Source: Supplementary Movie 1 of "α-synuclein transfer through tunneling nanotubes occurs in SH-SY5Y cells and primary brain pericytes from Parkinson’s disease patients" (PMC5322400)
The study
The authors film human SH-SY5Y neuroblastoma cells and brain pericytes from Parkinson's disease patients. They study tunneling nanotubes (TNTs), thin actin-containing membrane channels that link two cells without attaching to the substrate, and ask what these do with α-synuclein, the main protein of Lewy bodies.

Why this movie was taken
It belongs to the live imaging of SH-SY5Y co-cultures. From the text, green should be α-synuclein-A53T-EGFP, a mutant form, stably expressed. Red cells express an mCherry construct; the caption does not say whether this is mCherry alone or α-synuclein-mCherry. Left: transmitted light with green overlaid. Right: green and red fluorescence of the same field, with an enlarged inset at lower right, which at the start shows a red cell. Cells were kept at 37 °C and 5% CO2 in an incubator microscope. The clock appears to be min:s, from 00:00 to 1360:36 (about 23 h), roughly 3.8 min per distinct frame. The scale bar's length is not given.

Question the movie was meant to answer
Do green and red cells make thin contacts, does any labelled material pass between them, and what becomes of it over time?

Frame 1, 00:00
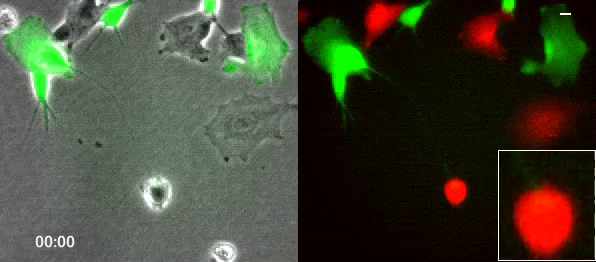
These human neuroblastoma cells form a mixed culture in which one population expresses α-synuclein-A53T-EGFP and the other an mCherry construct, so each label marks the cell that made it. α-Synuclein is normally a small, largely soluble protein that binds vesicle membranes, and the A53T mutation makes it more prone to aggregate. Cells explore their surroundings with actin-rich protrusions. In other cultures, some of these become tunneling nanotubes (TNTs) that carry vesicles, organelles or protein between cells, and α-synuclein fibrils can cross inside lysosomes (PMC8291706). The experiment asks whether A53T α-synuclein takes that route.

At the start, the EGFP fusion fills its host cells diffusely, as expected for mostly soluble protein. A bright donor cell sends short, branching processes from one pole and a far longer, thin one across cell-free ground toward an isolated mCherry cell. That thread fades partway, but an EGFP strand on the same curve runs into the mCherry cell, where it ends in a small, irregular EGFP patch. The two cells are therefore probably linked already, and some α-synuclein-A53T-EGFP is already in or on the mCherry cell. The patch is not mCherry leaking into the EGFP channel, since other bright mCherry cells show none. How it arrived precedes the movie, and whether the thread is continuous, open-ended or free of the substrate cannot be judged here. The mCherry cell is rounded and phase-bright, hence weakly spread, perhaps recently plated, dividing or stressed.

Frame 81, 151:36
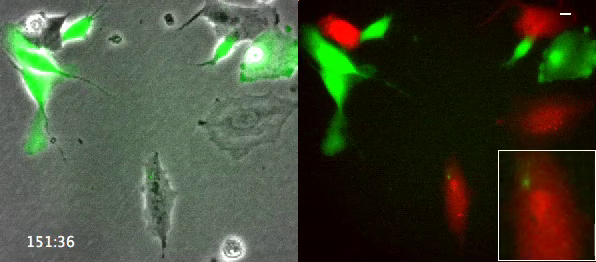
The link to the donor is lost, and the mCherry cell keeps its α-synuclein-A53T-EGFP as it spreads. During the first 20 minutes or so an EGFP strand still runs into the cell, ending in one or two bright patches. By about 23-27 minutes that strand has shortened into the cell, while the tip of the donor's thread draws back to roughly halfway and stays there. Either a bridge broke or two overlapping processes parted. EGFP inside the cell rises by perhaps half in this period, but cell and strand together stay roughly constant, so the cell seems to take in strand material already present rather than receive a continuing flow.

The recipient pushes out protrusions within a few minutes and is a spindle by 53 minutes, so it was viable and probably re-adhering; no division is seen. Its mCherry dims, largely because the same protein is spread through a thinner cell. The irregular EGFP patch condenses into a compact spot at the pole facing the donor by 38 minutes, and through 151 it repeatedly splits into two or three parts and rejoins. This fits vesicles or small aggregates rather than free protein, though surface-bound material is not excluded.

Meanwhile, the donor's branched pole replaces its fine processes with a dim, fan-shaped lamella, probably actin-driven exploration.

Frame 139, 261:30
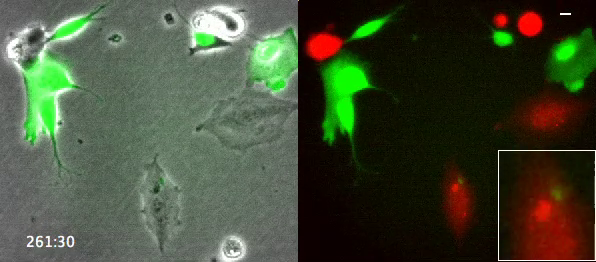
The recipient handles its α-synuclein-A53T-EGFP as movable cargo, splitting and regrouping it with little change in total amount. The compact deposit stretches into an arc by about 205 minutes, separates into two or three smaller patches at 212-242, then re-forms as one body by 257-261 on the opposite flank of a compact mCherry-rich body. The peak brightness falls while the deposit is divided, but the EGFP summed over the cell changes little. The two labels stay close without clearly merging. This suggests several vesicles or aggregates moving, and perhaps clustering, along microtubules near an endolysosomal region. Since mCherry survives lysosomal acid and EGFP dims in it, the mCherry body may be a lysosome cluster, but no organelle is marked. The movement makes a fixed thread remnant less likely, though not surface-bound material. With no rise in the total, there is no sign of continuing supply.

The donor resolves into at least two bright bodies, so it is probably adjoining cells rather than one. Their lamella contracts into thick lobes, while a new fine process grows toward the recipient and branches without reaching it.

Elsewhere, an mCherry cell rounds up sharply by 254-261 minutes, entering mitosis or detaching.

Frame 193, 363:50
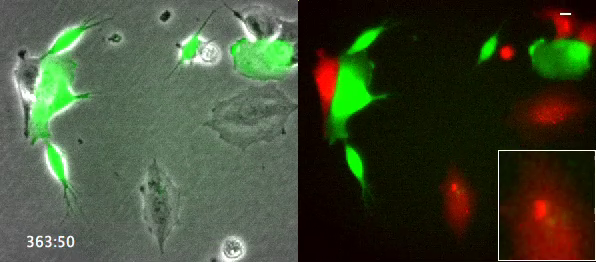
The recipient's α-synuclein-A53T-EGFP gathers into one bright body, then splits again into several smaller ones rather than disappearing. It lies against the flank of the mCherry-rich body by 284 minutes and is most compact at about 284-306. From 314 a second, weaker spot appears at the mCherry body, and by 329-363 the cargo is two or three dim puncta clustered around it. The peak brightness halves, but the EGFP summed over the cell falls only by about a fifth, so most of this apparent fade is dispersal of the cargo. A small loss to acid, degradation or bleaching cannot be excluded. Some puncta sit so close to the mCherry body that contact or partial merging is possible, but nothing brightens, so there is no sign of resupply.

The donor cluster now visibly comprises separate cells: the spindle-shaped one nearest the recipient draws away by 363 minutes. No EGFP thread is evident in the narrow gap it leaves, and its long leading process gives way to shorter branches that do not reach the recipient. A neighbouring mCherry cell meanwhile elongates along the remaining donor.

The cell that rounded up at 261 was in mitosis: two touching mCherry daughters appear by 280, and within about 30 minutes they respread, one of them over or under the large EGFP cell.

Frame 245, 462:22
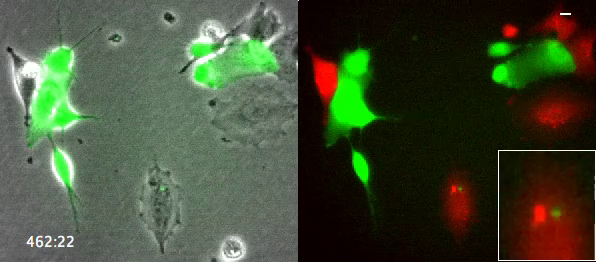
The recipient regroups its scattered α-synuclein-A53T-EGFP into one compact body. The puncta around the mCherry-rich body draw together at 379-420 minutes, and from 432 a single round spot sits beside it, slightly separate. The spot is about twice as bright at its peak as the scattered puncta were, yet the EGFP summed over the cell is almost unchanged. The cell is therefore clustering cargo it already held, probably through transport along microtubules, and neither new delivery nor recovery from acid quenching is needed. The mCherry body also sharpens, so both compartments may be gathering near the cell centre. The two signals remain side by side, giving no evidence of fusion into one compartment.

No visible bridge accompanies this. The nearest donor replaces its spread of fine processes with longer, more bundled ones pointing toward the recipient, but they still stop short. Behind it, fine strands now span the gap to its neighbours; these could be retraction fibres or TNT-like links.

Elsewhere, a small EGFP cell migrates, with a rounded mCherry cell alongside, to meet a large EGFP cell that has extended a lamella toward it.

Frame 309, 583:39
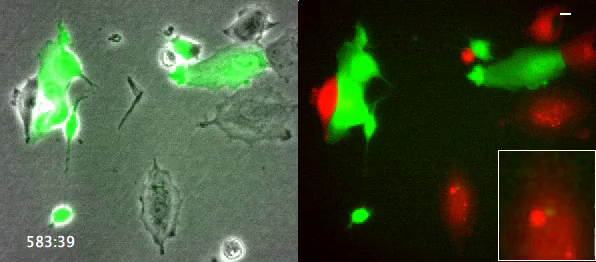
The donor nearest the recipient goes through mitosis and passes α-synuclein-A53T-EGFP to both daughters by inheritance, with no bridge needed. By 485 minutes it has rounded up and withdrawn the processes it aimed at the recipient, and at 523 it is elongating in cytokinesis. During division it shifts back to the cluster, perhaps pulled by fibres too thin to see. By 560 there are two respreading daughters, lying end to end at 576. At 583 one remains on the cluster with a new fine process, while a compact EGFP cell farther away is probably the other, having rounded and come loose.

The recipient's EGFP deposit stays compact and bright through the donor's rounding, so it does not depend on that donor's processes. From about 510 minutes it dims in place beside the mCherry-rich body, reaching about half its peak brightness by 583. Unlike the earlier splitting, the EGFP summed over the cell now falls too, so this is real loss of signal. It sets in after hours of little change under the same imaging, and neighbouring EGFP cells do not dim, so steady bleaching explains it poorly. Acidification of the compartment or degradation of the fusion protein is likelier; in acid, EGFP loses much of its fluorescence (pKa about 5.9; PMC4207750) and mCherry does not. A few fainter mCherry puncta appear elsewhere in the recipient.

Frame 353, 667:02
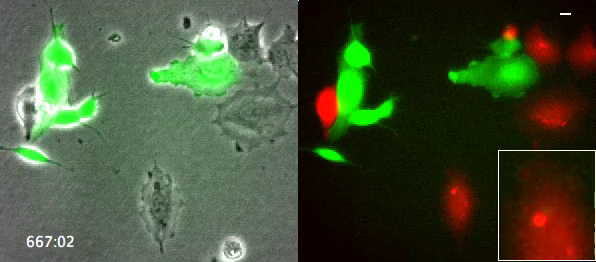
The recipient keeps losing α-synuclein-A53T-EGFP signal. The compact spot beside the mCherry-rich body fades steadily through 598-632 minutes, halving roughly every 50 minutes, and by 667 only a faint remnant is left against the body's flank. It shrinks in place rather than splitting, and the signal summed over the cell falls with it, so dispersal of the kind seen earlier does not explain the loss. The mCherry body stays compact and sharp, so defocus is a poor explanation, and a steady bleaching rate would not begin so late. An acidifying or degrading compartment fits best; quenched but intact α-synuclein would look the same, so clearance is not proved. No donor process reaches the recipient, so nothing visible would replenish it.

In the donor cluster, the daughter at the edge becomes a spindle with fine processes, then realigns against its neighbour by 667, probably through adhesion and contraction. The compact EGFP cell is carried or moves out of view, and a similar rounded cell appears near the cluster at 621-625, then spreads into a spindle within about 25 minutes. Such jumps suggest loose attachment and drift, and leave its identity as a daughter uncertain.

The rounded mCherry cell shifts around its small EGFP companion; their signal overlap probably reflects stacking, not transfer.

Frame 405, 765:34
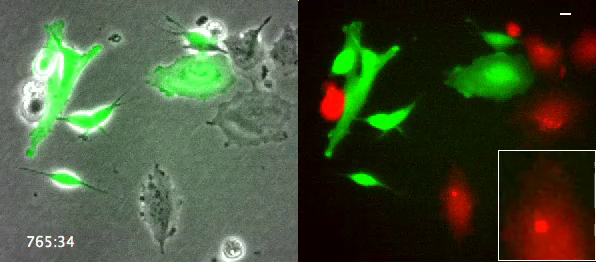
Two donor cells in the cluster round up almost together. The upper one is a smooth sphere by 682-697 minutes and splits into two touching daughters at 712, which respread by about 745; each inherits α-synuclein-A53T-EGFP. The large spread cell beside it collapses between 697 and 709 into a rounded body, leaving branched, beaded EGFP strands where it had been attached. These are probably retraction fibres, showing that thin strands can arise without being TNTs. At about 724 this body separates into two lobes that spread apart, and a long, forked cell lies there by 750, so it probably divided too, though overlap prevents a firm count. The daughter of the earlier division pulls away, rounds, then respreads and touches the cluster with a fine process; any EGFP exchange there would be invisible.

The recipient loses the last of its visible EGFP. A faint remnant persists against the mCherry-rich body until about 735 minutes and is near the detection limit from about 745, while that body stays compact and sharp. The loss is now far more complete than at any earlier dimming, supporting lasting quenching or degradation. No donor process visibly reaches the recipient.

The small rounded mCherry cell separates from its EGFP companion showing no evident EGFP, supporting stacking rather than transfer.

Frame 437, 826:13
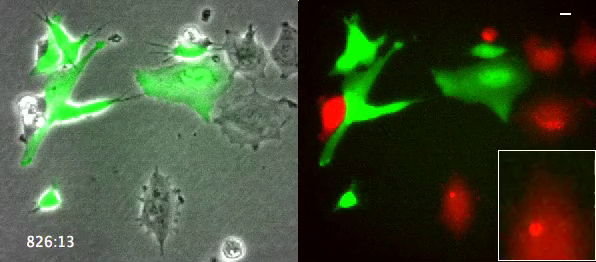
A small, spindle-shaped donor now makes the first visible contact with the recipient since the early thread, then snaps back. It advances from 765 minutes, and by 784-788 its leading process meets the recipient's edge. The touch persists to about 803, while the opposite end extends a longer process with a broadened tip. Less than 4 minutes later, at 807, the donor is a rounded cell beside its far process, well away from the recipient; it partly respreads by 815 and is compact again by 826. So sudden a recoil suggests that the front adhesion let go under tension, with new adhesion at the rear and actomyosin contraction pulling the cell off, though weak attachment could contribute. No strand remains between them.

The recipient gains no distinct α-synuclein-A53T-EGFP deposit, and its mCherry body stays compact. About 20 minutes of touching therefore need not deliver detectable cargo; small amounts could be missed.

Elsewhere, the donor beside the cluster presses against its neighbour and sends a fine process to, or very near, the large EGFP cell, whose lamella becomes angular and extends to an mCherry cell. Exchange between EGFP cells would be invisible, and no EGFP is evident in that mCherry neighbour.

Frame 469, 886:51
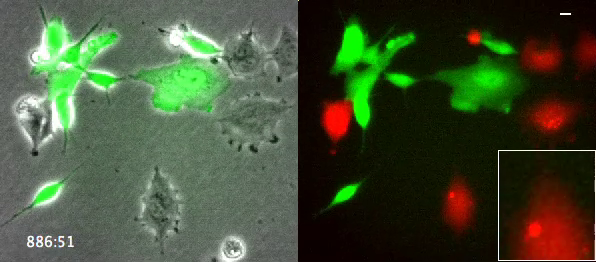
A donor cell shuttles between the cluster and the large EGFP cell, and thin strands form as it moves away from each. It leaves the cluster by 834 minutes, overlaps the large cell by 849, and trails a faint EGFP thread back toward the cluster at 857-864. By 879 it has returned to the cluster, and a fine strand now spans to the large cell, whose edge is drawn to a point, suggesting tension. In other cultures TNTs can form when touching cells separate, but these strands could equally be retraction fibres. Both ends carry EGFP, so any exchange is invisible.

The large cell reshapes its lamella and loses broad contact with its mCherry neighbour. The mCherry cell beside the cluster spreads into a teardrop with no evident EGFP.

The small donor, compact at 826, respreads into a bipolar spindle without reaching the recipient. The recipient still shows no distinct α-synuclein-A53T-EGFP deposit, while its mCherry body persists, so nothing suggests renewed delivery.

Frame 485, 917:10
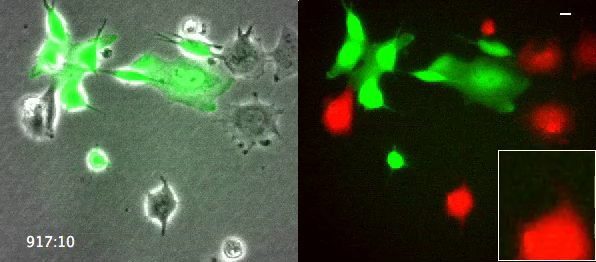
The recipient abruptly contracts from a flat spindle into a compact, phase-bright cell, as adhesions release and cortical actomyosin probably tightens. Early mitotic rounding and simple contraction would look alike at this stage; no division is visible. Most of the change falls between 909 and 917 minutes, leaving thin processes at both poles. Its mCherry brightens because the same protein now lies in a thicker cell, and this hides the mCherry body, whose fate cannot be followed here. It does not hide α-synuclein-A53T-EGFP, which is recorded separately and was visible in this same cell when it was rounded at the start. No EGFP deposit is evident, so the cargo has not regrouped or reappeared as the cell rounds.

The small donor also rounds, between 906 and 909 minutes, shifting along its former leading process with faint fibres beside it. This suggests front anchorage with rear release. By 917 it is nearer the recipient, but no strand joins them.

The shuttling donor shortens its strand to the large EGFP cell and overlaps it by 909, drawing its body away from the cluster while a fine EGFP strand still reaches back there by 917. The strands thus behave as contractile, adhesive tethers; transport through them remains untested, since both ends carry EGFP.

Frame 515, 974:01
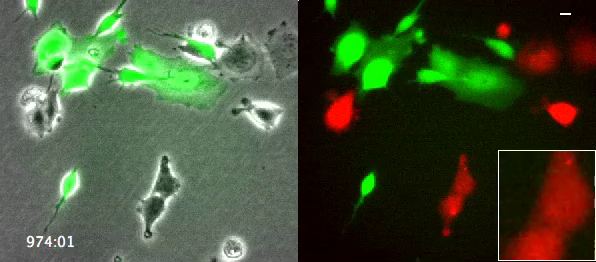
The recipient goes through mitosis. It withdraws its polar processes by 924-928 minutes, is a smooth sphere until 936, elongates at 940 and by 944 is two touching daughters. Cortical actomyosin and osmotic pressure probably round the cell, and a contractile ring then splits it. By 951-955 both daughters are respreading, which thins them and dims their mCherry.

No distinct α-synuclein-A53T-EGFP is seen in the dividing cell or in either daughter. There was no visible deposit left to divide, and any residue would be partitioned and diluted below detection, so this adds nothing about whether the protein was degraded. One bright mCherry punctum emerges by 966 in the daughter farther from the cluster, with only fainter ones elsewhere, so the compact body may have passed largely intact to one daughter; it could not be followed through the rounded stage.

No donor contacts the daughters. The small donor respreads with long processes at both poles, then shortens the one facing the cluster. The shuttling donor's strand to the cluster thickens into a process at 936-947 and is withdrawn by 974, again transiently. A flat mCherry cell near the large EGFP cell also contracts, without visible division so far.

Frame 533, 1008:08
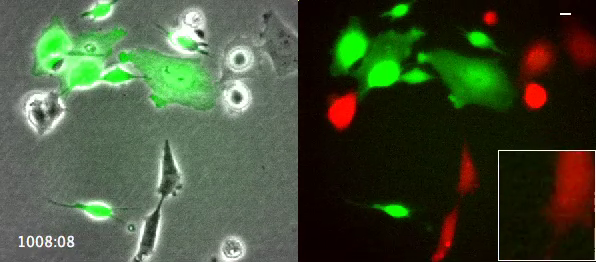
The recipient's two daughters migrate apart, drawing the connection between them into a thin strand. They slide past each other while elongating at 977-985 minutes, and from 992 only this narrow link joins two spindles moving in opposite directions. It could be an unsevered cytokinetic bridge, about 50 minutes after division, or an adhesive tether. Either would be a thin intercellular link made by division rather than by TNT outgrowth. One bright mCherry punctum stays in the daughter farther from the cluster, so the earlier body's material was probably inherited unequally. Neither daughter shows distinct α-synuclein-A53T-EGFP.

The small donor rounds by 985 without dividing, then respreads as a bipolar spindle by 1000. Its new process points toward that daughter but does not visibly reach it, and no transfer is evident.

Beside the large EGFP cell, the flat mCherry cell rounds by 992 and the already contracted one by 1008, both possibly entering mitosis. The shuttling donor returns to the cluster, trailing another strand to the large cell.

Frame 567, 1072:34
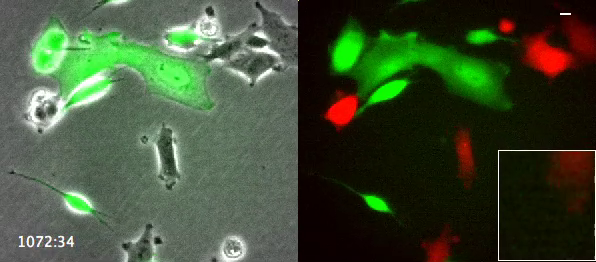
The recipient's daughters complete their separation. Their thin link persists at 1027 minutes but has apparently broken by 1031, as each tip retracts. Abscission or a snapped tether would fit equally. The daughter nearer the cluster shortens into a blunt cell with ruffled ends, while the other, after moving partly out of view, spreads several short processes by 1072. At the edge of the field an EGFP-bearing cell or process meets this second daughter repeatedly between about 1019 and 1069, a contact only partly in view; its EGFP overlaps the daughter's margin, but neither daughter shows a distinct deposit inside. A small phase-visible particle with a faint EGFP trace moves along the first daughter's flank and appears extracellular. Shed material is therefore a possible alternative to TNT delivery, although no uptake is seen.

The small donor lengthens its far process and shifts away from them.

The large EGFP cell and the cluster join lamellae into a broad bridge by 1053, through contact or overlap; fusion is not resolved. A bright donor elongates beneath it and by 1072 touches the adjacent mCherry cell, without evident transfer. Of the two rounded mCherry cells, the dimmer one divides: it elongates at 1012 minutes and is two cells by 1016, respreading by 1030. The brighter one respreads without dividing, so its rounding was not a completed mitosis.

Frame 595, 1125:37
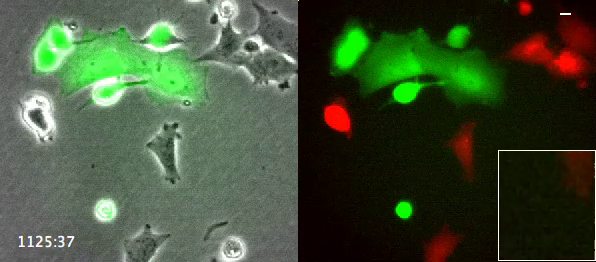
The α-synuclein-A53T-EGFP donors keep making and breaking contacts without visible delivery to mCherry cells. The bright donor holds its touch on the rounded mCherry cell through about 1083 minutes, then the two separate. By 1106 it has regrown a process that falls short, and by 1125 it is compact, with a thin process over the neighbouring EGFP lamella. No distinct EGFP appears in the mCherry cell, though glow from the adjoining bright donors would obscure small amounts.

The small donor shortens its far process and lengthens the opposite one, then rounds between 1110 and 1114 minutes and recoils toward the recipient's daughters. This probably reflects release at one pole and contraction toward the other; its smooth sphere also allows mitosis, but no division is visible. It reaches neither daughter, and both spread without distinct EGFP.

The phase-visible particle leaves the first daughter's flank, and a similar one later sits at the large EGFP cell's edge, favouring extracellular material. A step in EGFP brightness across the joined lamellae suggests overlap rather than fusion, though thickness could contribute.

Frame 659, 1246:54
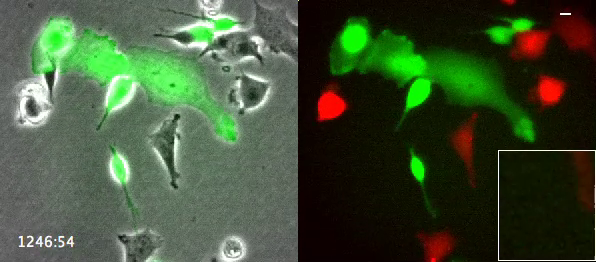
The small donor makes the longest clear contact yet with recipient lineage, still without evident α-synuclein-A53T-EGFP delivery. Between 1144 and 1167 minutes its sphere respreads as a single spindle, so it had rounded without dividing. One pole meets the daughter farther from the cluster and stays at or very near it through about 1227, while the opposite process reaches out and shortens. By 1246 a longer, fainter process appears to stop just short. No distinct EGFP appears in either daughter, though small or diffuse amounts would be missed.

The large EGFP cell pushes a corner out from 1186, reaching a thick stalk with a broad, ruffled tip by 1246. This looks like actin-driven leading-edge growth, not a TNT. Its border with the neighbouring EGFP lamella sharpens as that lamella retracts and ruffles, strengthening overlap over fusion.

Another donor briefly sends a fine process to an mCherry cell near 1205, again without visible transfer. A second mCherry cell there detaches and contracts by 1227; no division is seen.

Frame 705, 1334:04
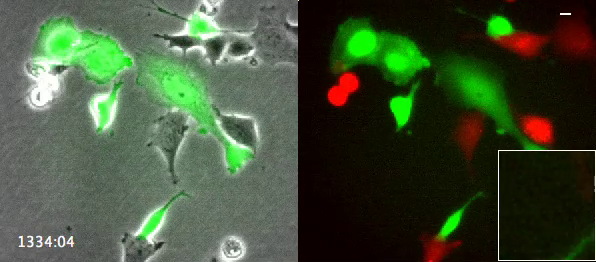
The small donor now presses directly against the recipient's farther daughter, giving the most prolonged contact yet. It arrives by 1262 minutes, shortens against that cell by 1288, and remains there at 1334 while sending a new process the opposite way. No distinct α-synuclein-A53T-EGFP appears in the daughter, again suggesting that contact alone is insufficient for detectable delivery.

The joined EGFP lamellae part by 1288, leaving fine links, so they were separate cells adhering or overlapping. The donor below them recoils, leaving a faint strand; by 1303 a curved process spans back, and by 1318 the cell is stretched against the lamella again before shortening. An EGFP speck nearby shifts toward this donor from 1303 to 1334. It could be shed material or fragments on a retraction fibre, offering a non-TNT source.

The mCherry cell beside the cluster rounds by 1303 and forms two touching daughters by 1334, completing mitosis. Another mCherry cell meets the large EGFP cell's stalk without evident transfer.

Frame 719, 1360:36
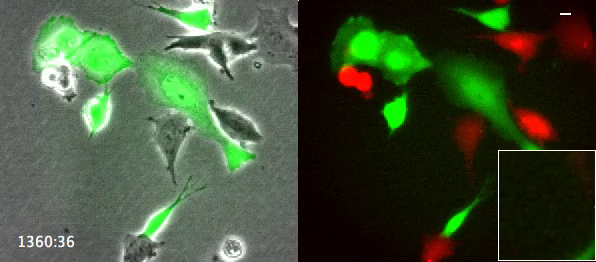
The α-synuclein-A53T-EGFP donors end the movie still making contacts, with no detectable delivery. The small donor has stayed pressed against the recipient's farther daughter for over an hour. Its opposite process lengthens, then forks by 1349 minutes, probably as actin growth splits one leading tip. The daughter still shows no distinct EGFP, and a donor near other mCherry cells spreads and separates without visible transfer.

The newly divided mCherry daughters pivot, press together and reach the EGFP cluster by 1356; one starts a small protrusion by 1360, probably early respreading. Mixed signal at that border, and a dim mCherry patch shifting across the adjoining EGFP cell, could be overlap or uptake; stacking is simpler. The EGFP speck meets a faint tail from its neighbouring donor and is then lost from view, favouring cell-attached material over freely shed debris.

Across 23 hours, the early recipient deposit remains the best candidate for transfer. TNT passage, and the deposit's final fate, remain unproven here.

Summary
These neuroblastoma cells continually extend actin-rich processes, touch, pull apart and divide, which gives α-synuclein-A53T-EGFP several possible routes between cells. At 00:00 a donor sends a long, thin thread toward a rounded mCherry cell, and an EGFP strand on the same curve runs into that cell, which already holds an EGFP patch. Within about 27 minutes the link is lost: the strand shortens into the recipient and the donor's thread draws back. The deposit then behaves like internal cargo. It splits into several puncta around a compact mCherry-rich body and regroups twice (212-257 and 314-432 minutes) while its total EGFP changes little. From about 510 it dims in place, halving roughly every 50 minutes, and is near the detection limit by about 745. Donors divide at 485-560 and 682-745, passing the fusion to their daughters by inheritance. The recipient divides at 917-944, and its daughters stay linked by a thin strand until about 1030. Neither shows distinct EGFP, even while a donor presses against one from about 1258 to 1360. Elsewhere, EGFP cells repeatedly form strands as they separate or retract.

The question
The movie answers it partly. Thin contacts between donor and mCherry cells are supported: the early thread (0-20 minutes) probably links the two, and later contacts (784-803, 1156-1227 and 1258-1360) are clearer. Labelled material is in or on the recipient from the first frame and stays after the link is lost, which fits transfer. But most of it arrived before filming; passage along the thread is not seen, the middle of the thread is too faint to prove continuity, and surface binding or uptake of shed material remain possible. The fate is better answered: the cargo is kept for hours, divided and regrouped, then its EGFP is lost well before the recipient divides. The late onset argues against steady bleaching; degradation and acid quenching cannot be separated. Substrate attachment and open-endedness, which would define a TNT, are not shown.

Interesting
First, the cargo's EGFP is held for about eight hours, then lost over about four, beside the mCherry-rich body. This could be a late endolysosome acidifying or degrading its contents; in other cells α-synuclein fibrils cross TNTs inside lysosomes (PMC8291706). I am confident of the timing, less of the cause. A lysosomal marker, an acid-resistant tag on α-synuclein and bafilomycin would test it.

Second, prolonged direct contact at 1258-1360 minutes gives no detectable delivery, whereas the early thread runs straight into a deposit. Delivery may need a specific structure or recipient state rather than touch alone. Confidence is low, with one candidate event. Many scored contacts, filmed from before the link forms, with actin and membrane markers and confocal imaging, would test it.

Third, thin strands arise without TNT outgrowth: the division link at 992-1027 minutes, and strands left by retracting or separating donors at 701-716 and 857-879. Some could carry cargo or be miscounted as TNTs. I am confident that they form, not that they transport. Midbody markers, z-stacks and photoactivatable α-synuclein would separate these cases.

